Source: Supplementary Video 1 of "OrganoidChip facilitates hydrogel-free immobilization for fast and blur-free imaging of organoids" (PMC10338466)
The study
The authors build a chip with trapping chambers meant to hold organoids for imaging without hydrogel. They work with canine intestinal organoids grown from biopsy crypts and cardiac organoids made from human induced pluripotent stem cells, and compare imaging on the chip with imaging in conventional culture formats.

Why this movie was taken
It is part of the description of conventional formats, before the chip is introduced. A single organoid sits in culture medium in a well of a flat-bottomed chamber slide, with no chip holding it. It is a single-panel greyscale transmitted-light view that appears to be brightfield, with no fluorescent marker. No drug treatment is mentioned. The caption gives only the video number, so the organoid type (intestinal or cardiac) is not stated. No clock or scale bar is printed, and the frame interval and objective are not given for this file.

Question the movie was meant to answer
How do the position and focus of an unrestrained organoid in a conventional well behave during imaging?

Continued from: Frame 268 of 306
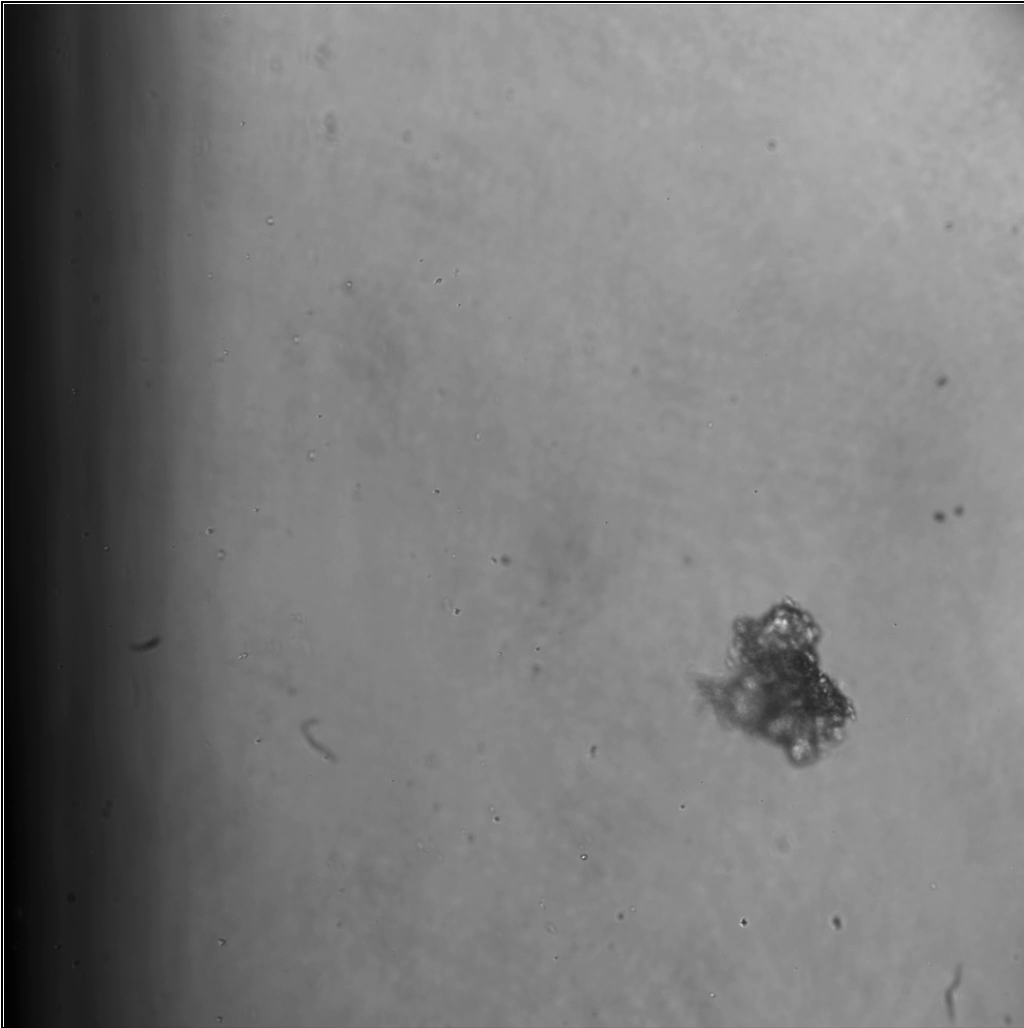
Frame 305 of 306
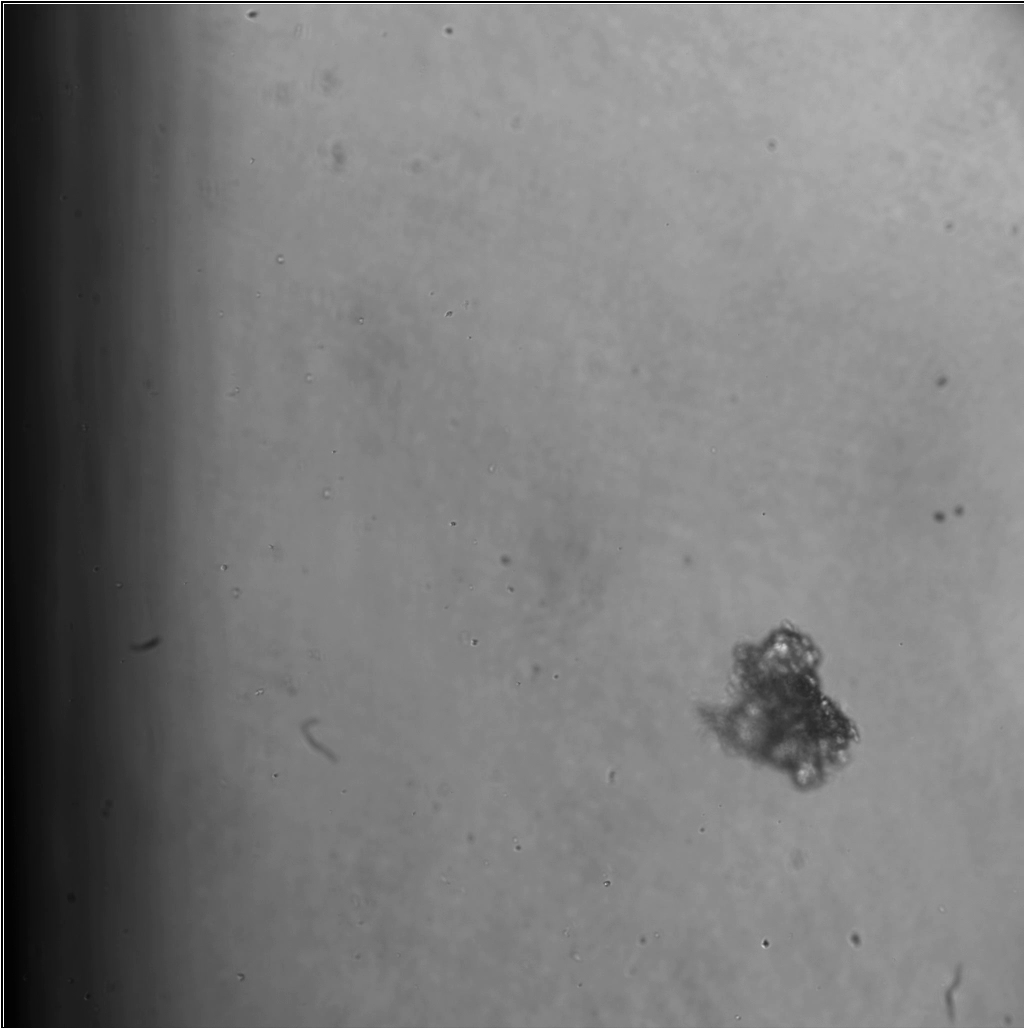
The organoid is carried another seventh or so of its length along the wall, so it ends slightly more than one body length from where it began. Its pace does not slacken and it is still turning, so its cells have formed no visible hold on the floor. Loose particles also keep up their different speeds, so a sustained current explains the motion better than a fading disturbance; a uniform part of the drift could still come from the stage, because nothing visible marks the well along that direction.

The organoid turns by another two degrees or so, as much as in earlier intervals: the frayed flank gains, and the leading bulge edges outward while the trailing lobe does not. Near-wall particles still travel about half as far again, so shear remains the likely cause.

The trailing lobe loses definition most clearly now, its rounded cells or blebs blurring on the wall-facing edge, and the frayed flank is already soft. Only the far flank keeps a fairly crisp edge, consistent with slow tilting plus a small height change that takes most of the tissue away from focus. The lobes keep their arrangement, so cohesion holds. No shedding, spreading or beating is evident, leaving the organoid type unresolved: its cells hold together, but nothing holds them in place.

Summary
The organoid is a multicellular cluster that cell-cell contacts, and probably some matrix, hold together. No gel surrounds it and it shows no attachment to the floor, so moving medium can carry it. From frame 1 to frame 305 it travels slightly more than one body length along the well wall. Its pace is nearly even after a slightly slower start that the loose particles share, which favours a sustained current over a fading disturbance; convection is one guess. Over the movie it also turns by about twenty degrees, two to three in every interval. Loose particles advance faster toward the wall and slide outward more downstream; both gradients would turn it this way, at a rate similar to, though somewhat below, its own.

All parts of the cluster lose fine detail as it drifts. The frayed, wall-facing flank and the wall-facing edge of the trailing lobe lose about half or more of theirs, while the far flank loses roughly a third and ends as the crispest part. Slow tilting with a small height change would explain this. The lobes keep their arrangement throughout, with no visible shedding, spreading or beating. Real elapsed time is unknown.

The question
The unrestrained organoid holds neither a fixed position nor uniform focus. For this one organoid the position part is clear: frames 1, 78, 154, 230 and 305 show continuous drift and steady turning. How much of the drift is motion relative to the well is less certain. The specks and fibres that stay put include several that recur in the study's recording of another sample on the chip, so they lie in the optics, and the straight wall excludes drift only across it. The turning and the unequal particle speeds cannot come from stage drift, but a uniform part of the advance could.

The focus part is answered partly. Detail is lost everywhere but unequally between frames 1 and 305, which fits tilt plus a height change better than a uniform focus shift, but no depth measurement separates these from bending strands. The organoid never leaves focus entirely. In the study's brightfield chip recording, a tissue lodged among posts shifts by no more than about half a pixel over 500 frames. That suggests restraint helps, but the tissue is different and larger and neither frame interval is known, so drift speeds cannot be compared.

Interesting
Rounded, refractile bodies stud the organoid's edges throughout. They could be healthy surface cells, blebs or dying cells; I am unsure, since none visibly detaches. Annexin V and propidium iodide, with cleaved caspase-3 staining, would separate these.

The frayed flank ends in fine strands, faint from frame 1 and plain at frame 154. They could be matrix left from culture, mucus or loosely attached cells. That strands exist is fairly certain; their identity is a guess. Staining for laminin, collagen, mucin and nuclei would identify them, and a focal stack would show whether they bend in the flow.

The core stays dark and no lumen or beating is visible. This could reflect a solid, thick tissue, a collapsed lumen or a dying centre; confidence is low because thickness alone darkens brightfield. Optical sections with nuclear, E-cadherin and cardiac troponin T staining would reveal structure and type, viability and hypoxia dyes would test the core, and fast calcium imaging would test for contractile activity.

